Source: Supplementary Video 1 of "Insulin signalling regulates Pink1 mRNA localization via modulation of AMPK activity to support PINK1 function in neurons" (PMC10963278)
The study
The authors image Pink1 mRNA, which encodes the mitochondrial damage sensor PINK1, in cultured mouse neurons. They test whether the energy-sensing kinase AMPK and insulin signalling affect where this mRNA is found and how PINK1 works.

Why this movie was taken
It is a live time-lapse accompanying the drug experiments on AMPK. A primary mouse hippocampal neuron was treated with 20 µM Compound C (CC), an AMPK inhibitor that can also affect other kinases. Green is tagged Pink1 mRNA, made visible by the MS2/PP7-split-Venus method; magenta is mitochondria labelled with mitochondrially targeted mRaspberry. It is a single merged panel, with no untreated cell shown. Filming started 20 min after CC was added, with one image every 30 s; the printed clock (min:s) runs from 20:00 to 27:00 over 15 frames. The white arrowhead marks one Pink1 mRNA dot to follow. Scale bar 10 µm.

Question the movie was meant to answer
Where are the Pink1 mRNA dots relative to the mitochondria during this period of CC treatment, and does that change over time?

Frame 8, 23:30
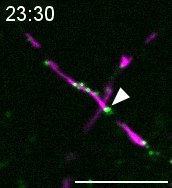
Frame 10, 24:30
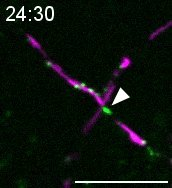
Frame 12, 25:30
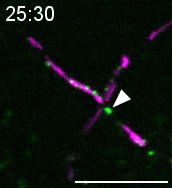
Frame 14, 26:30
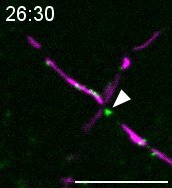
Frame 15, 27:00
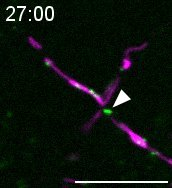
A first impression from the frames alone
Matrix retreats from a stationary Pink1 mRNA, so separation comes from the mitochondrion moving. Frames: the arrowed dot overlaps the tip at 20:00 and loses overlap by about 24:30. A gap opens by 25:30 and lasts to 27:00. Over the whole movie the dot shifts only a few tenths of a micrometre, while the matrix end withdraws by roughly 1 µm. Established: an untethered mRNA particle in cytosol would usually wander visibly over tens of seconds. Inference: something other than visible matrix holds the dot, such as an emptied outer-membrane sleeve, ER, an endosome, the cytoskeleton or the dim crossing mitochondrion. Loss of overlap would then be a handover or matrix withdrawal, not diffusion away after a tether breaks. The background does not describe this route.

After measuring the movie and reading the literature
Mitochondrion tip pulls back from a still mRNA
In the single event this movie shows, the Pink1 mRNA spot said to leave its mitochondrion hardly moves; instead the end of the mitochondrion pulls back about one micrometre and leaves the spot bare, for reasons the movie cannot reveal.

This rests on one arrowed mRNA dot in one neuron. There is no untreated movie and no organelle marker, so neither the effect of Compound C on this event nor the identity of any anchor could be tested.

The authors present the dot as dissociating from a mitochondrion. The first reader noticed that it is the mitochondrion that moves, and that is correct. Supplementary Videos 2 and 3 are the separate channels of the same neuron, so both objects can be measured alone. The mitochondrial end stays near its starting position for six frames, advances at frame 7 when a thin strand reaches the next mitochondrion, and then withdraws about 1.1 µm. The dot shifts about 0.2 µm. Its steps do not follow the tip's. About four fifths of the separation is therefore mitochondrial. The mitochondrial body does not drift and its sharpness holds, though a tilt of the tip out of focus cannot be excluded.

Several measurements qualify this. Overlap had already fallen to 0.48 at frame 4. The dot is a cluster, partly beyond the tip from the start, and its bright area halves. It may never have been tied to this tip. Elsewhere, magenta leaves and returns at two sites, showing that such reshaping is common in this neuron, but the mRNA there moves by up to about a micrometre, so these are not repeats of a still mRNA left behind. Overlap of the other mRNA is no lower at the end (0.75) than at the start (0.67), after a dip to about 0.52.

The reader's argument that something must hold the dot is weaker than it sounds: 82-88% of beta-actin mRNPs in hippocampal dendrites are stationary over a minute. A firmly tied cluster should have been dragged, so a weak or absent grip is a fair inference. Late endosomes, ER or matrix-poor membrane are possible holders. The paper finds more Pink1 mRNA at late endosomes after the drug, but none of these is labelled here.

The population evidence for tether loss is untouched: overlap falls at two hours, and the phospho-mimetic SYNJ2BP restores it in neurites. Mitochondrial motility is unchanged by the drug, although end retraction was not measured.

Figure 1d contains the retreat without comment. I found no paper describing it, but the original tether paper could not be opened. What remains is a caution: in this example, lost overlap is not mRNA departure. Fast z-stacks with membrane, ER and Rab7 markers, with and without drug, would decide the cause.

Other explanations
These overlap, so they do not sum to 1. 1) Tether breaks and mRNA diffuses away: about 0.07 for this event; dot net 0.16 µm in frames 8-15 against about 0.7-0.9 for the tip; excursions shorter than 30 s are unseen. 2) CC breaks the mitochondrial tether and a second anchor (late endosome, ER, cytoskeleton) holds the mRNA: about 0.25; the paper has more late-endosomal Pink1 mRNA after CC, but no marker here. 3) Dot never tied to this tip, only overlapping within resolution: about 0.3; part of the cluster lies beyond the matrix edge from frame 1 and overlap was 0.48 at frame 4. 4) Outer membrane or thin matrix-poor tubule still carries the dot: about 0.2; strands cross it at frames 2 and 7; later magenta of 3-16 cannot exclude membrane. 5) Handover to the dim crossing mitochondrion: about 0.03; no magenta left under the dot. 6) Focus, drift or bleaching: about 0.1; magenta field mean 6.5-7.5, sharpness steady, body not drifting, but no z-stack, so a tilt of the tip alone is not excluded. 7) A tip-bound part of the cluster left or bleached and only the distal part is followed: about 0.2; area halves, although the centroid hardly shifts and the rest of the field fades more (to about 25%).

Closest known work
Nearest opened: PMC10963278 (source, passages): same movie, reports the loss of overlap as dissociation; left as new is only that, in this 1 event, the tip accounts for about four fifths of the separation. PMC10946522 (passages): 82-88% of beta-actin mRNPs in hippocampal neurons stationary in 1 min movies; stillness is ordinary; no mitochondria. PMC6333918 (passages): RNA-bearing Rab7a endosomes pause on axonal mitochondria over 2 min; a possible holder; no Pink1 dot or tip retreat followed. PMC9481926 (passages): Cox7c mRNA moves with axonal mitochondria; opposite behaviour, untreated. PMC12858718 (review, passages): AMPK inhibition releases Pink1 mRNA towards endolysosomes, with ER proposed to bridge; no imaging of this route. PMC9081165 (original Pink1 tether paper): not openable, so it may already show this.

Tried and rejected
My earlier claim that mRNA at two further sites is parked: rejected by tracking. First kymograph path missed the dot by about 8 px; its tip values were discarded and remeasured. One script failed on a library argument. Drift, bleed-through and magenta bleaching were rejected as main causes; focus is only partly excluded. Background-green drift was noisy (up to 0.85 px); the 5 px shift in the lower-mitochondrion box is shape change. One linked track in the crossing neurite also drops from 172 to 11 magenta (frames 8-13), but it hops between neighbouring spots and cannot be called a second event. Searches for matrix retreat from stationary mRNA found none, titles and abstracts only.

